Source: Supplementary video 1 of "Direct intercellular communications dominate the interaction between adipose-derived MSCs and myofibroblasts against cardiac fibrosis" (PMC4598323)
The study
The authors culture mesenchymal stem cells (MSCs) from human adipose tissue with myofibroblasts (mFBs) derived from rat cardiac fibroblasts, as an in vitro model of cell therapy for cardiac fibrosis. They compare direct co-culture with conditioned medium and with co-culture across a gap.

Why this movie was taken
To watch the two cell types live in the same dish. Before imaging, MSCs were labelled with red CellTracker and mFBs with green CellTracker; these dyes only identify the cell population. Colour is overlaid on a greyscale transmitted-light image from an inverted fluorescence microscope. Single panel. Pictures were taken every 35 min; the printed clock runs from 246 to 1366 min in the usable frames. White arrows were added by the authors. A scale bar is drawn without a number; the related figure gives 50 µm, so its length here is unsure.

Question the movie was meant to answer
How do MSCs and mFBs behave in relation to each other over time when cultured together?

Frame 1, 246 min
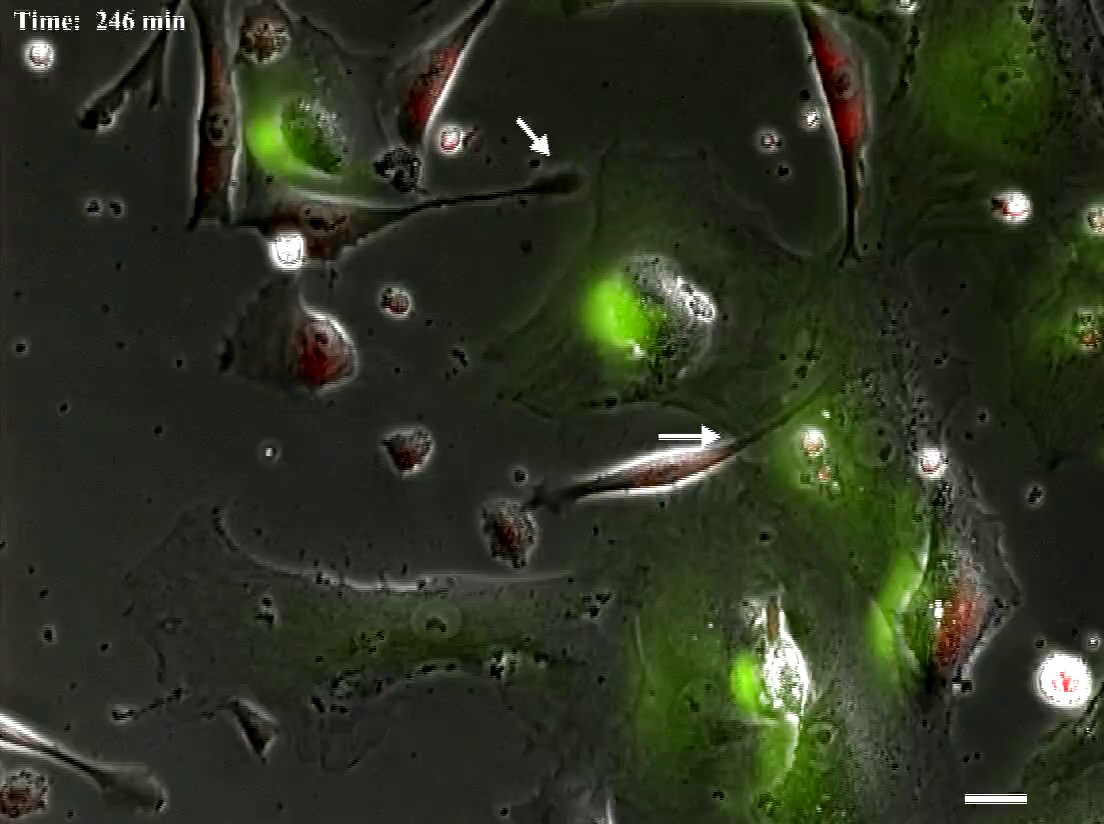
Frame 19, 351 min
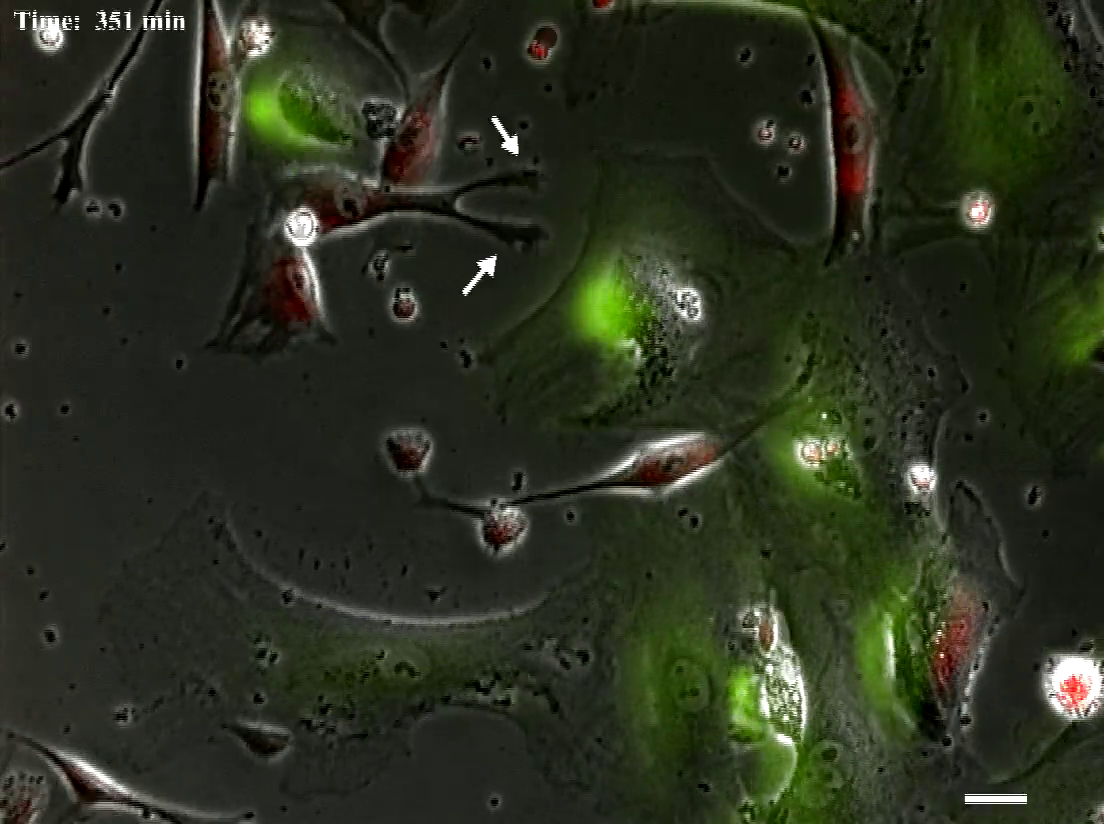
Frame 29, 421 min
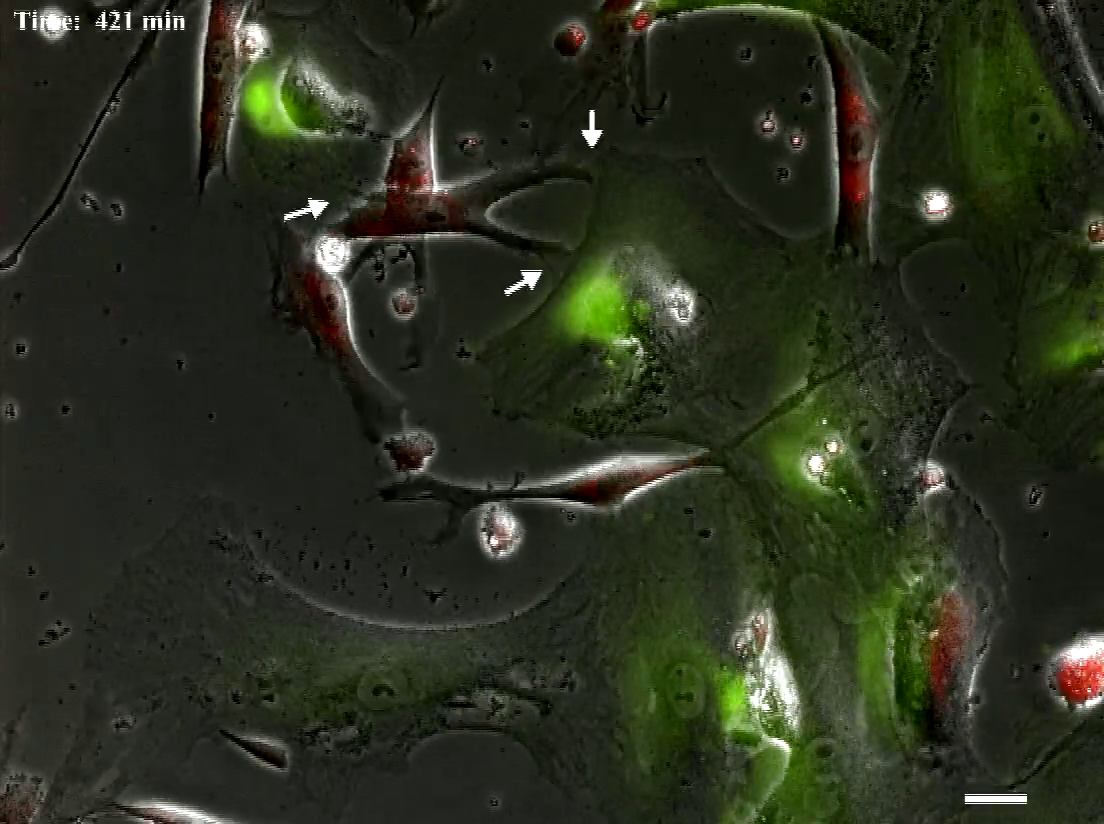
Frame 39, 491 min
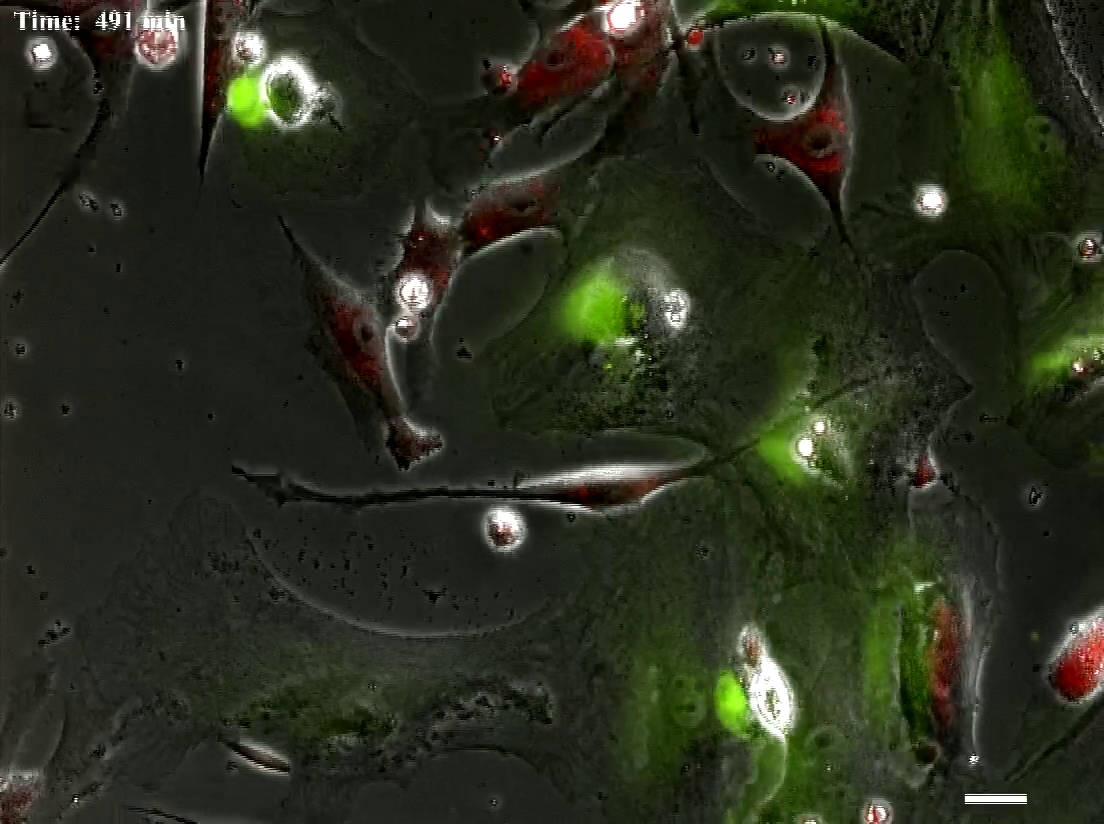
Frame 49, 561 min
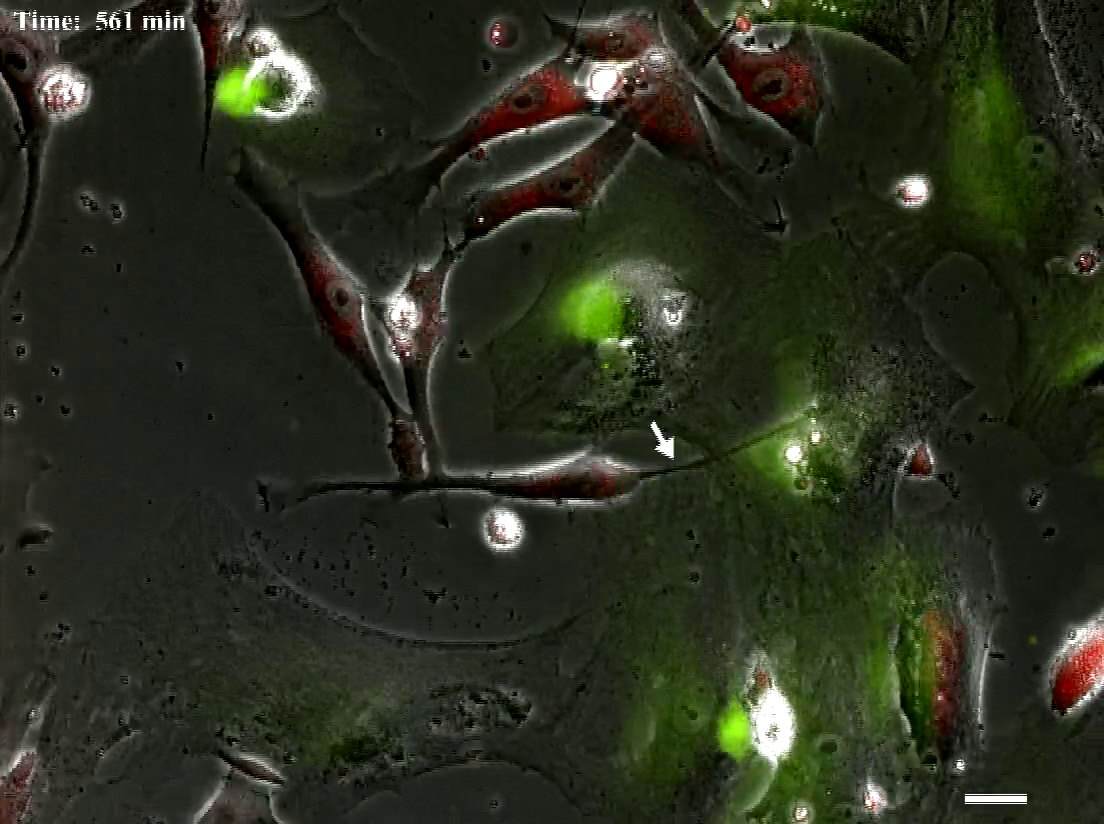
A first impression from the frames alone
Rounded bodies appear to ride on crawling MSCs and to pass from one MSC to another. Frames: one bright rounded body sits on the touching MSCs at 246-421 min and moves with them toward the central mFB by 491-561 min. It is beside the elongated MSC at 631 min, reverses direction with that MSC by 666-736 min, and ends near the upper-left mFB's border, where it stays from about 876 min to the end. A second bright body moves with the MSC cluster above the central mFB from about 526 to 946 min. The notes do not describe this. Inference: a dying or poorly spread cell sticks to MSC surfaces and is carried, possibly handed between MSCs and left at an mFB. MSC migration could then move cell remnants around the culture. Identity across 35 min gaps is likely but not certain.

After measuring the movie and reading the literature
Crawling stem cells drag some rounded bodies along
In one dish, two of three suspected rounded bodies moved in step with the stem cells touching them, and one of these may have changed carrier, but two other bodies also drifted with no stem cell touching them, so a true hand-over is unproven.

The part that weakens the claim comes first. Of four rounded bodies followed while no mesenchymal stem cell (MSC) visibly touched them, two stayed within 3 um over 12 hours, but two moved: one 66 um net, in steps up to 32 um, and one 44 um across a myofibroblast. Movement alone therefore does not prove carriage. Faster imaging, z-sections and a viability dye, which a hand-over claim needs, do not exist for this movie.

What remains is timing. Three bodies were suspected of riding on MSCs; two of the three move in step with a touching MSC beyond shuffled order. The cleanest was not in the first reader's note. A small red body lies still for 175 min (net 1.7 um). An MSC arrives, and the body then travels about 147 um with it (residual 7.0 um against 15.6 shuffled, p=5e-5). It may be on the cell or inside it.

The first reader's main body is a bright sphere about 14 um across. It keeps red MSC dye at every time measured and covers about 235 um. Its steps fit the neighbouring MSCs better than chance (p=2e-4), yet only 4 of 11 large steps fit closely. It shifts with a retracting MSC, lands on a second, and is left behind when that one crawls away, so it was not firmly inside. It later moves with another to within 2.9 um in a 32 um step. Between these, a 31 um jump matches no nucleus and is no larger than a free body's step. Transfer between MSCs is thus possible, not resolved.

The third, very red body stays at one MSC's edge for 350 min, net 96 um, but its step timing does not beat shuffling (p=0.11). A fourth is touched by MSCs and left in place.

Seen: co-movement of two bodies in one field. Untested: adhesion, death, engulfment, hand-over, any effect on myofibroblasts. The paper does not describe it in the text I read, nearly all of it; Figure 4A shows the sphere unlabelled. The second movie is the same field, so there is no replicate.

Nearest known work I opened has astrocytes dragging and engulfing dead cells; epithelial arms pushing corpses and amoebae carrying beads are relatives. What is new is modest: crawling MSCs dragging rounded bodies, one of which was left behind whole. Nuclei were read by hand, unblinded, and lengths roughly double if the main movie's bar is 50 um.

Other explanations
1. Loose drift, rolling or self-movement for part of A's path (about 40%; as the whole account of A, about 25%). For: H and F move with no MSC touching, in steps up to 32 um, and A's 31 um jump has no matching nucleus. Against: A's steps fit neighbours better than shuffled order (p=2e-4), and E and the small body stay still, though they may be stuck down.
2. A changes neighbours by brief release and chance re-sticking rather than direct hand-over (about 35%). For: the 631-666 gap and faint contact. Against: M1-M2-A contact before that gap. Not separable at 35 min.
3. Riding inside an MSC. A about 5% (bright, round, left behind); D about 40% (overlaps M2's outline, stays with it). No z-sections.
4. Different bodies appear at each place (about 8%). Against: one body of like size, red dye at every time measured.
5. A live rounded MSC crawling weakly (about 12%). F shows a red body with a process at 316 that then moves over an mFB. Mitosis unlikely: A stays round 1,120 min.
6. Delivery to an mFB: no support; MSCs touch A there too.

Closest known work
Nearest opened: PMC3312890 (passages). Astrocytes adhere to dead cells, drag them to the cell body and engulf them on time-lapse. Same: corpses dragged by non-professional phagocytes. Left as new here: the carriers are crawling MSCs, the cargo can be left behind whole (A), and one body may change carrier.
PMC13522565 (passages), summarising Hoijman 2021 (not opened): epithelial arms push and disperse apoptotic cells in zebrafish. Differs: pushing, not riding.
PMC6364505 (passages): Dictyostelium carries particles by nonspecific adhesion. Differs: amoeba, beads.
PMC7864402 (passages): mesenchymal lines engulf necrotic cells at low rates. No carriage in the passages.
PMC9537123 (passages): MSCs and Muse cells phagocytose apoptotic fragments.
PMC10349065 (abstract only; no keyword match): MSC efferocytosis.
No paper was found on MSCs carrying and passing a whole rounded cell; title and abstract searches are a weak test of absence.

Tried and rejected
Withdrawn: 'bodies no MSC touches stay put' (H and F move). Withdrawn: B as a proven carried body (p=0.11). Finer timing in movie 2: absent. Automatic track of A failed at 841-1156 min near the bright mFB and was disturbed by arrows, so read by eye. Automatic follow of D after pickup jumped to other cells; replaced by hand reading. Body G's track failed and is not used. One carrier for all of A's path: rejected. Shuffle tests use hand-read nuclei from an unblinded reader and few steps, so p values are guides. Global drift rejected (E and the small body).

